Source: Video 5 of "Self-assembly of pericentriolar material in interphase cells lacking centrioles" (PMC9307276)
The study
The authors use human RPE1 cells whose centrioles were removed with the PLK4 inhibitor centrinone B, and study how pericentriolar material (PCM, the protein material that normally surrounds centrioles) and microtubules are organised in interphase.

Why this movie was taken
It follows PCM in a living centriole-free AKAP450 knockout cell. AKAP450 is the Golgi adaptor that recruits PCM and microtubule minus ends to the Golgi; the minus-end stabiliser CAMSAP2 is still present. Green is stably expressed GFP-CDK5RAP2, a PCM protein; red is SiR-tubulin (100 nM, overnight), marking microtubules. The cell was filmed for about 7 min (200 frames, 2 s apart) before 10 µM nocodazole, a microtubule-depolymerising drug, was added; the drug was washed out at about 27 min (frame 801 of the recording). Labels in the frames give the stage. The printed clock (min:s) reads 00:00 in both the first frame and a later washout frame, so it seems to restart; playback timing is uncertain. Single panel; scale bar 5 µm.

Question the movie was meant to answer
How do the GFP-CDK5RAP2 signal and the microtubules behave before, during and after nocodazole treatment, and are the two related?

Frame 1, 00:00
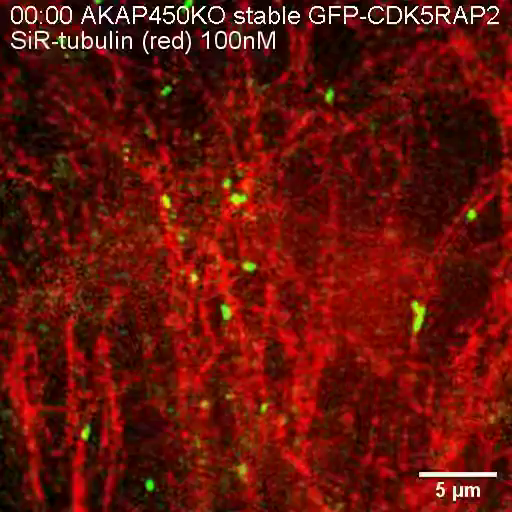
This cell has to organise its microtubules without either of its usual hubs. In a normal RPE1 cell, centrioles gather PCM into a centrosome, which nucleates and anchors microtubules, and AKAP450 brings PCM and minus ends to the Golgi. Here centrinone B has removed the centrioles and the AKAP450 gene is knocked out. What remains is PCM, including CDK5RAP2, which in other work binds and activates γ-tubulin complexes, and CAMSAP2-stabilised minus ends. Dynein could still carry PCM along microtubules toward minus ends, but neither dynein nor CAMSAP2 is labelled.

Before drug, the microtubule network is intact: SiR-tubulin shows long fibres and bundles, densest in the central region. GFP-CDK5RAP2 is not gathered into one centrosome-like body. It forms more than a dozen separate clusters, from faint specks to elongated bodies 1–2 µm long. Several lie on or beside bundles, some grouped in the dense central region, while others sit apart toward the periphery. That placement suggests attachment to microtubules, but in so dense a network overlap could be chance, and one frame cannot show transport.

Nocodazole will test whether microtubules position or hold these clusters together, and washout whether the clusters mark sites of regrowth. SiR-tubulin is taxane-based, so it may slow depolymerisation somewhat.

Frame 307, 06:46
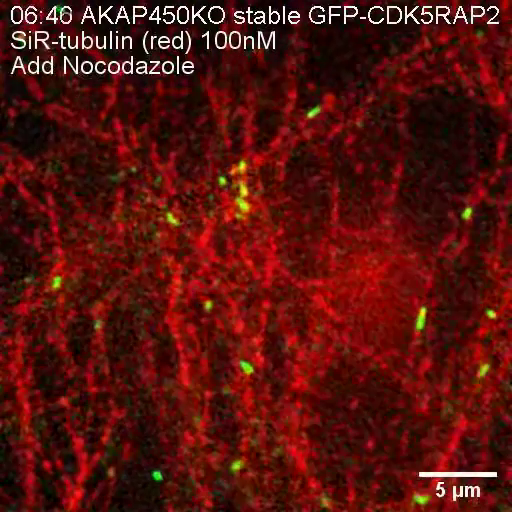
Before the drug, CDK5RAP2 clusters travel through an intact microtubule array, and some gather where bundles converge. One peripheral cluster follows a bundle inward about 10 µm in roughly 4 min, then stalls. Two others, one from the near periphery and one from just beside the centre, approach the central group, which becomes a chain of bodies. The elongated body beside the dense region splits in two; its lower half drifts about 2.5 µm off, then runs outward, covering almost 3 µm within 7 s at about 06:10. One cluster in a microtubule-poor area barely shifts.

Directed movement along bundles makes chance overlap less likely. That outward burst, near 0.4 µm/s, is motor-like, whereas the long inward run averages only about 0.04 µm/s, so pauses, opposing motors or sliding microtubules probably slow net transport. Inward movement fits dynein carrying PCM toward minus ends; the outward run needs a plus-end motor or tracks of mixed polarity. Fusion and splitting compete.

Nocodazole is only now being added. Bundles persist, so the somewhat weaker SiR-tubulin signal cannot yet be called depolymerisation; bleaching or focus could explain it.

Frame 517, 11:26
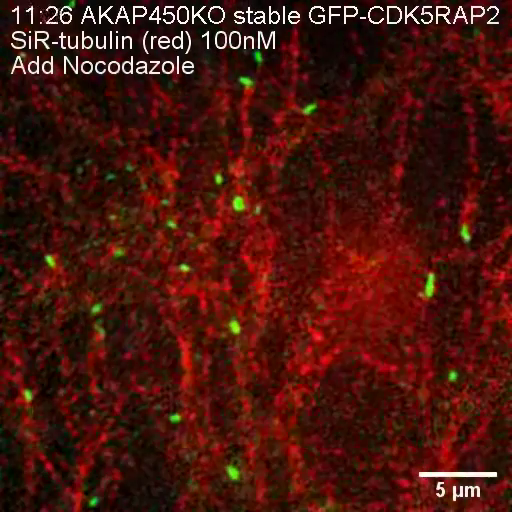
Nocodazole, which binds free tubulin and blocks regrowth, is beginning to act, but much of the microtubule array survives and still carries CDK5RAP2 clusters. Some long SiR-tubulin fibres become shorter, broken stretches. The total fibre signal, however, falls only slightly faster than it did before drug, so bleaching may explain much of the dimming; the fragmentation is better evidence of depolymerisation. Surviving bundles are probably the most stable (acetylated, CAMSAP2-capped or taxane-protected).

One cluster arrives from the upper periphery, dwells beside a stationary one, then follows a bundle inward about 5 µm between 09:20 and 10:40. Above the central group, what appears to be the same body reverses onto another bundle and covers about 5 µm outward in 13 s, near 0.4 µm/s. A member of the central group had left along that bundle from 08:20, moving about 5.5 µm. Such a fast reversal fits motors and mixed polarity, not diffusion. A lower peripheral cluster also moves about 3 µm inward late on.

The lower part of the central chain condenses within the first minute into one compact body that stays put, as if cohesive PCM had fused. The clusters do not dissolve while the array thins.

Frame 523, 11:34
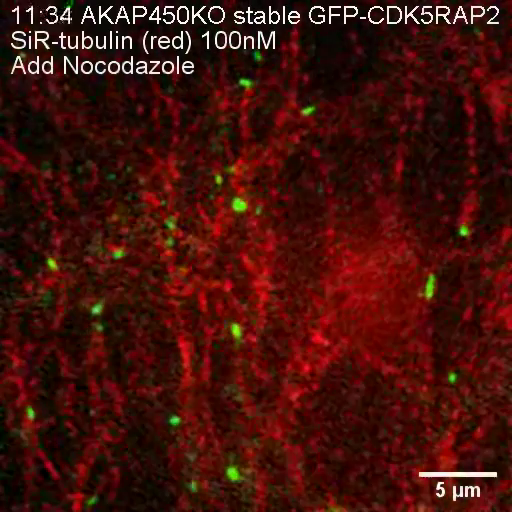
Over these few seconds the cell changes little: surviving microtubule bundles persist, and most CDK5RAP2 clusters keep their shape and stay within a few tenths of a micrometre of where they were. Differences in the weaker SiR-tubulin patches are no larger than noise, so this interval adds no clear further depolymerisation.

One peripheral cluster stands out. It shifts about 1.2 µm along a remaining fibre, slightly away from the central group, while its neighbours barely move. By the printed clock that is roughly 0.15 µm/s, several times the earlier inward average. A brief motor-driven run on a residual track is plausible, though two time points cannot exclude sliding of the fibre or a jump after release.

A small cluster below the central group is no longer at its earlier position, and a fainter one now lies nearly 2 µm away. It may have moved, but leaving the focal plane is equally possible, so this is not evidence that PCM dissolved.

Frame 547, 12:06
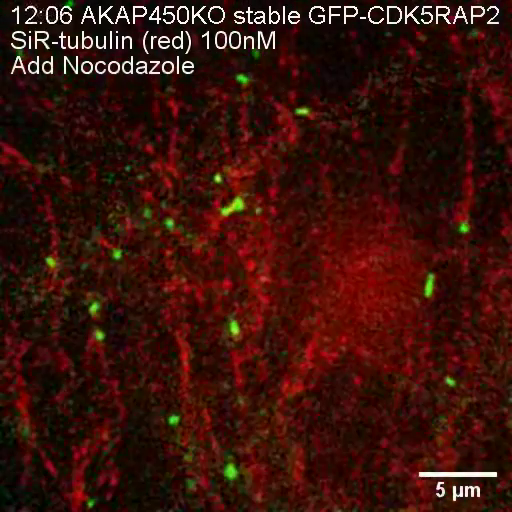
Nocodazole now strips the array much faster: between 11:34 and 12:06 the SiR-tubulin signal across the cytoplasm falls by about a sixth, roughly six times the rate of the preceding minutes. The clusters are sharp at both ends of the interval, so a focus change alone cannot explain it, and bleaching would not speed up so suddenly. The likeliest reading is that drug has reached an effective level and many remaining microtubules are shortening together. A few bundles persist.

Meanwhile the central PCM body that had condensed broadens. It stays compact until about 11:54, and by 12:06 is a two-lobed bar about 1.7 µm long. Opposing pulls on the remaining microtubules could draw out cohesive PCM, reversing the earlier fusion, but a second cluster entering the focal plane beside it is an alternative. The lobes remain joined, so this is not yet fission.

Most other clusters hold position, including the peripheral one at the end of a surviving fibre, consistent with attachment there. Several dim and return in nearly the same places, a brief focus excursion that warns against reading disappearance as dissolution.

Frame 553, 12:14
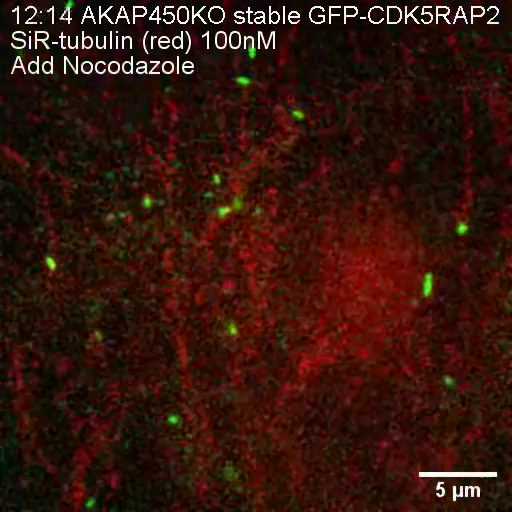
The cell shows no clear new response to nocodazole over these 8 seconds. Its surviving CDK5RAP2 clusters largely hold position, including the elongated peripheral body and the cluster at the end of a residual microtubule bundle. Several clusters to the left of and below the central group fade or vanish while others brighten, and SiR-tubulin fibres soften too. This mixed pattern fits another focus change across PCM lying at different depths, so neither PCM loss nor a sudden drop in polymer can be inferred.

The central two-lobed PCM now shows one bright and one much dimmer lobe, still about 1 µm apart and nearly touching. That favours two adjoining bodies at different heights and weakens my earlier reading that one body was being pulled apart; separation has not progressed.

One small cluster left of the centre appears about 0.7 µm from its earlier position. A short motor-driven step is possible, but a neighbour coming into focus is equally plausible.

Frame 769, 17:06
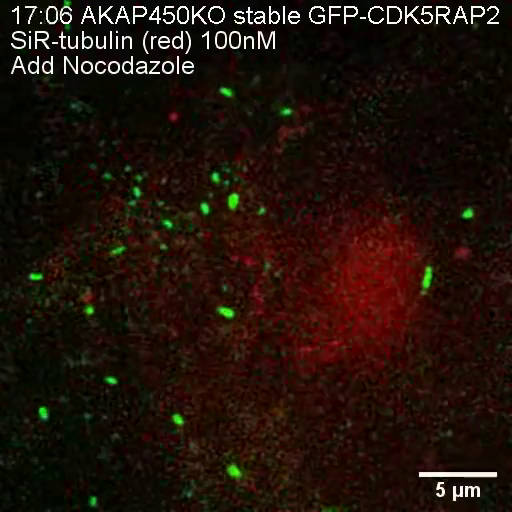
Nocodazole now removes most of the remaining microtubules, and CDK5RAP2 clusters lose mobility with them. Long SiR-tubulin fibres persist at 13:06, break up by 14:40 and leave only short stubs by 17:06. The diffuse perinuclear signal is not fibrous, so it is probably unpolymerised tubulin or dye background.

While tracks last, clusters still move: one left of centre travels about 3 µm outward, stopping by about 14:40. The adjoining central bodies, both sharp and touching at 13:06, lie about 2 µm apart by 13:54, so the earlier height difference does not explain everything; residual pulling may have separated them. From 15:26, most clusters hardly move. The parallel losses support microtubule-dependent transport.

PCM survives as scattered, compact clusters; one stays within about 1 µm after its fibre disappears. Cohesion therefore does not need an intact array. More specks appear left of the central group, possibly dispersed or newly assembled PCM, though refocusing could reveal them too.

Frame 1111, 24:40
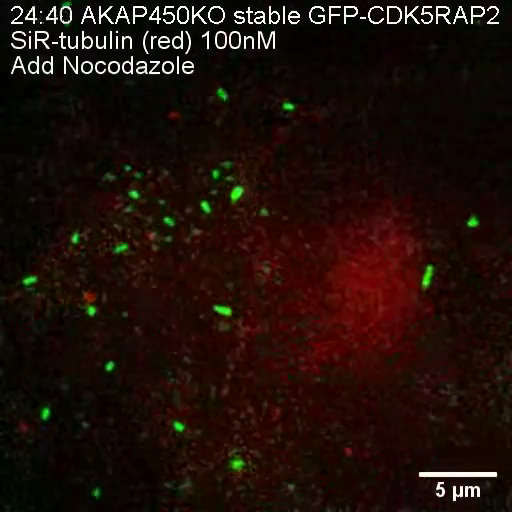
The cell has now lost almost all visible microtubules, and its PCM is effectively parked. Most SiR-tubulin stubs fade after 17:06, but a faint curved remnant beside an upper cluster is still detectable at 24:40, so a little polymer resists the drug, perhaps because its minus ends are CAMSAP2-capped or SiR-tubulin stabilises it. The rounded diffuse signal persists without fibres, supporting unpolymerised tubulin or dye background.

Most CDK5RAP2 clusters shift only 0.1–0.6 µm in over seven minutes, in differing directions, and some tilt slightly. The largest clear shift, about 0.9 µm by a cluster in the lower periphery, happens mostly before 20:54 and then stalls. Even that averages about 0.002 µm/s, far below the roughly 0.04 µm/s inward run before drug. This strengthens the case for microtubule-dependent transport; the residual wandering is probably confined diffusion in crowded cytoplasm.

The larger clusters neither dissolve nor coalesce, so a microtubule array and AKAP450 are both dispensable for keeping PCM compact here. One extra cluster becomes visible at the left periphery by 24:40; entry into focus is likelier than sudden assembly.

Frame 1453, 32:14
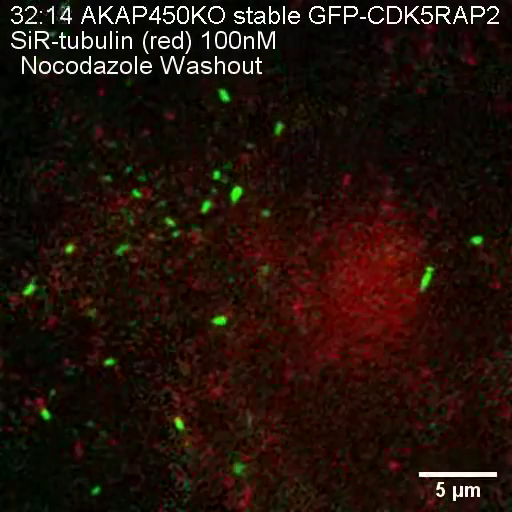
The cell is beginning to rebuild microtubules after nocodazole leaves, while all but a few CDK5RAP2 clusters stay parked. For the first few minutes of washout no clear SiR-tubulin polymer appears, and even the drug-resistant remnant near the upper cluster almost disappears. Between 31:00 and 32:14, short SiR-tubulin patches become visible across the cytoplasm. Some touch clusters, others lie well away from any visible CDK5RAP2. Touching alone is weak evidence for nucleation: signal at clusters already exceeded its surroundings under nocodazole, probably partly spectral overlap, and that excess rises only slightly here. PCM, CAMSAP2-capped seeds and free nucleation all remain possible sources, and no long fibres exist yet.

The clearest regained movement is abrupt. Just before 32:00 an upper cluster, parked for minutes, jumps about 1.8 µm toward the central group within 7 s, near 0.27 µm/s, and stops where the remnant had lain. That speed suggests a motor engaging a short track too faint to see, though a push by growing polymer is possible. Another cluster moves about 0.6 µm the other way. By contrast, the far-right cluster's roughly 1 µm drift begins before washout and mostly ends by 28:26, so it is not evidence of recovery.

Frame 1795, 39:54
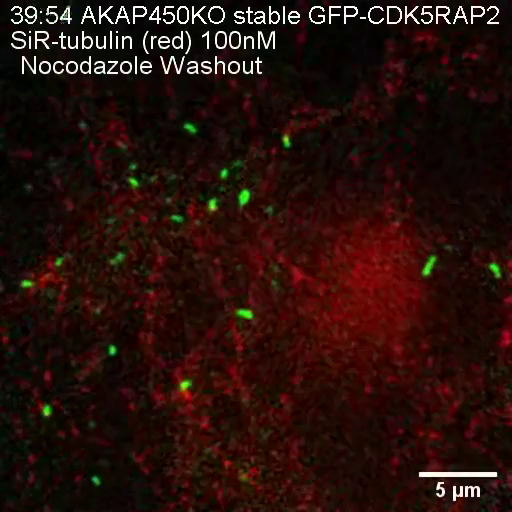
Microtubules are regrowing into short, sparse fibres, and more CDK5RAP2 clusters move again. One upper cluster sits at the base of a SiR-tubulin fibre that becomes distinct from about 33:34 and spans several micrometres by 38:34. The fibre follows the same curved course as the polymer remnant that resisted nocodazole, and the cluster had moved there before the fibre grew. Regrowth from a surviving seed, with the cluster riding on or captured by it, is therefore at least as likely as nucleation by PCM. Across the cell, SiR-tubulin excess at clusters peaks shortly after 32:14 and falls back by about 35:00 as fibres fill the surroundings, which allows some early growth at PCM but no lasting advantage. Many fibres touch no visible PCM.

Movement comes in bursts. One upper cluster jumps about 1.7 µm in 7 s near 34:50, about 0.25 µm/s, then stalls; the far-right cluster moves about 2 µm outward between 37:40 and 39:40; and the lower cluster moves about 2 µm inward, mostly late. Fast steps are still rarer than before drug. Their return with polymer supports microtubule-dependent motion by motors or pushing. Directions differ and no single PCM centre has formed.

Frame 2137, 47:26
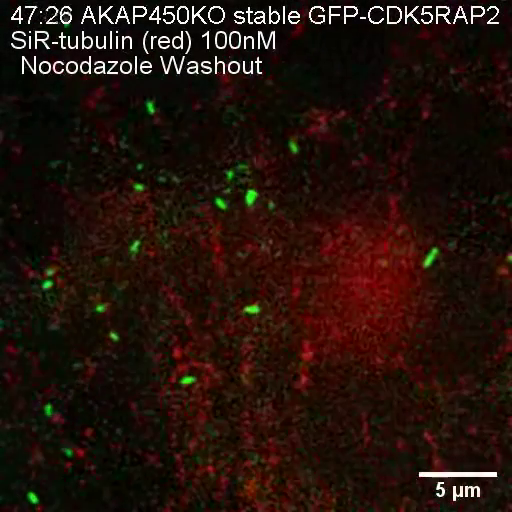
About 20 minutes after washout, the cell still has only short, sparse microtubules, and its PCM moves in isolated bursts without gathering. SiR-tubulin fibres of a few micrometres come and go, which fits dynamic instability, though focus and bleaching limit their detection. Losing both nucleation hubs may slow recovery.

PCM still touches some polymer. Around 42:26 a fibre runs from the lower central cluster, and at 43:40 one about 2 µm long ends at a faint left-hand cluster. That cluster brightens without moving, from growth or refocusing. Other fibres have no visible PCM. The upper cluster's fibre has shrunk to a separate patch by 47:26, which weakens stable anchoring there.

One lower peripheral cluster shifts about 2.5 µm between 41:06 and 43:40, then parks. The lower central cluster moves about 2 µm outward between 42:10 and 45:40, then partly returns. The uppermost stays put until 44:54, then moves about 2.5 µm outward, accelerating to roughly 0.025 µm/s. Most others wander a micrometre or less. Such uncoordinated runs suggest local motor action or pushing on scattered tracks of differing direction.

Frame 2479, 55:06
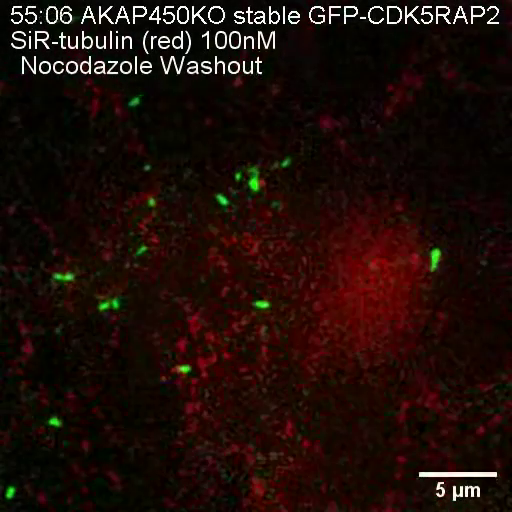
The cell's PCM is now beginning to coalesce locally, although SiR-tubulin shows only short, patchy microtubules. Two lower-left clusters close a gap of about 3 µm, mostly between 48:46 and 50:00, touch by about 51:14 and form one compact body by 53:46. Another left-hand pair meets at about 51:00 but stays two-lobed, and the leftmost pair comes into contact at about 54:20. In the upper central group, the brightest body joins a fainter neighbour. Beside the elongated right-hand body, a cluster runs inward about 3 µm from 53:00, meets its tip and ends as part of a club-shaped whole by 54:40, probably by fusion.

The PCM signal softens around 50:00–53:00 as focus shifts, but the joined shapes are sharp again by 54:40, and changing separations exclude whole-field drift. Clusters did not merge like this once fibres had gone under nocodazole, so regrown microtubules, even if barely visible, probably let motors bring cohesive PCM together; chance encounters could contribute. Local pairing still produces no single centre.

At 50:00 the upper cluster sits at the inner end of a several-micrometre fibre, then moves inward about 2 µm, fitting minus-end-directed transport. Polarity remains unproven.

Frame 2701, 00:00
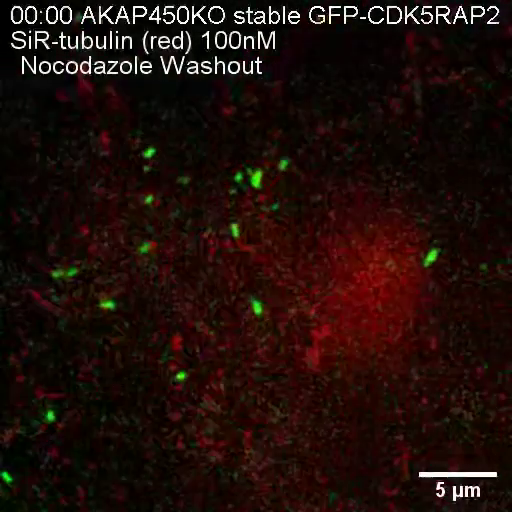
About 33 minutes after washout (the printed clock only rolls past 60:00), the cell's microtubules remain short and patchy, yet some CDK5RAP2 clusters still make directed runs. The uppermost cluster is parked until 57:34, then travels about 3 µm inward by 59:14, near 0.03 µm/s on average, and slows about 1 µm from a faint speck. If it is the one that ran outward before 47:26, it has reversed, which suggests tracks of mixed polarity or competing motors. After 59:14, a body from the upper central group leaves its neighbours, moving about 2 µm, up to 0.18 µm/s, to one end of a short SiR-tubulin fibre. The averages match the slow inward run before drug, but no step here reaches the fastest pre-drug bursts near 0.4 µm/s. Motor transport is likely, though the fibre could have pushed or pulled the body.

Cohesion varies: the two-lobed left-hand body becomes compact by 59:14, probably by fusion, while the leftmost pair, in contact at the start, parts to about 1.3 µm by 56:40 and stays roughly a micrometre apart. Contact therefore need not mean lasting fusion; local coalescence is reversible and still produces no single PCM centre.

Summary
This RPE1 cell lacks both centrioles and AKAP450, so its PCM exists as more than a dozen separate CDK5RAP2 clusters within a microtubule network. Before drug (00:00–06:46), some clusters moved along bundles. One travelled about 10 µm inward at roughly 0.04 µm/s on average, others joined a central group, and half of a body that split ran outward in a burst near 0.4 µm/s.

After nocodazole was added, the array thinned little for almost five minutes, and clusters kept running, one reversing outward at about 0.4 µm/s near 10:50. From about 11:30 the array collapsed: cytoplasmic SiR-tubulin fell by about 40% within 90 s, and only stubs remained by 17:06. Most clusters had nearly stopped by about 15:26 and stayed parked, yet compact, through 24:40.

After washout at about 27 min, short SiR-tubulin patches appeared between 31:00 and 32:14, and sparse fibres by 34:00. Fibre recovery levelled off by about 35:00–42:00, far below the starting array. Clusters resumed intermittent runs, with bursts up to about 0.27 µm/s. Several pairs coalesced at 50:00–55:06, while the leftmost pair touched and parted. By the second 00:00 (60 min), there was neither a dense array nor one PCM centre.

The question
The movie answers partly. Microtubules are needed for PCM movement: one-minute displacements above 0.8 µm make up about 15% of measurements in the intact array and early drug, none from 17:00 to 34:00, and return with polymer at a lower rate. PCM compactness is not acutely microtubule-dependent for these small clusters. In a companion movie of a cell also lacking CAMSAP2, one large PCM body broke into scattered clusters under nocodazole, so microtubules do hold larger assemblies together.

The reverse relation is weaker. CDK5RAP2 stimulates γ-tubulin-complex nucleation in other work [PMC10940162], and SiR-tubulin at clusters rose briefly at 32:00–33:00, but many fibres touch no cluster. The clearest cluster-associated fibre regrew along a remnant that had resisted nocodazole, so it may come from a surviving seed. Neither dynein, CAMSAP2 nor fibre polarity is labelled. A companion movie of the same genotype showed cluster displacement more than halved after the dynein inhibitor dynapyrazole, which supports dynein's involvement but does not identify the motor here. Bleaching and focus changes limit the reading of one cell.

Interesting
1. Several clusters stay rod-like without visible microtubules. The elongated right-hand body kept a length near 1.6 µm through the drug, although it had split before drug, shifted about 4 µm over the hour and joined another body at 54:40. PCM may form a fairly solid scaffold. Confidence: moderate. Test with FRAP and super-resolution.

2. PCM contact has different outcomes: the lower-left pair became one compact body by 53:46, while the leftmost pair touched at about 54:20 and parted by 56:40. Cohesion and opposing pulls may compete. Confidence: moderate, since depth changes can mimic contact. Test with fast volumetric imaging and acute dynein or kinesin inhibition.

3. Regrowth may start from drug-resistant seeds as much as from PCM, and stays sparse. CAMSAP2 can itself nucleate microtubules without γ-tubulin [PMC9239687]; loss of both hubs, residual drug, SiR-tubulin or bleaching could also explain the sparse array. Confidence: low. Test with EB3 tracking and labelled γ-tubulin and CAMSAP2 during washout, with tubulin staining at fixed times, in wild-type, centriole-free and AKAP450-rescued cells.

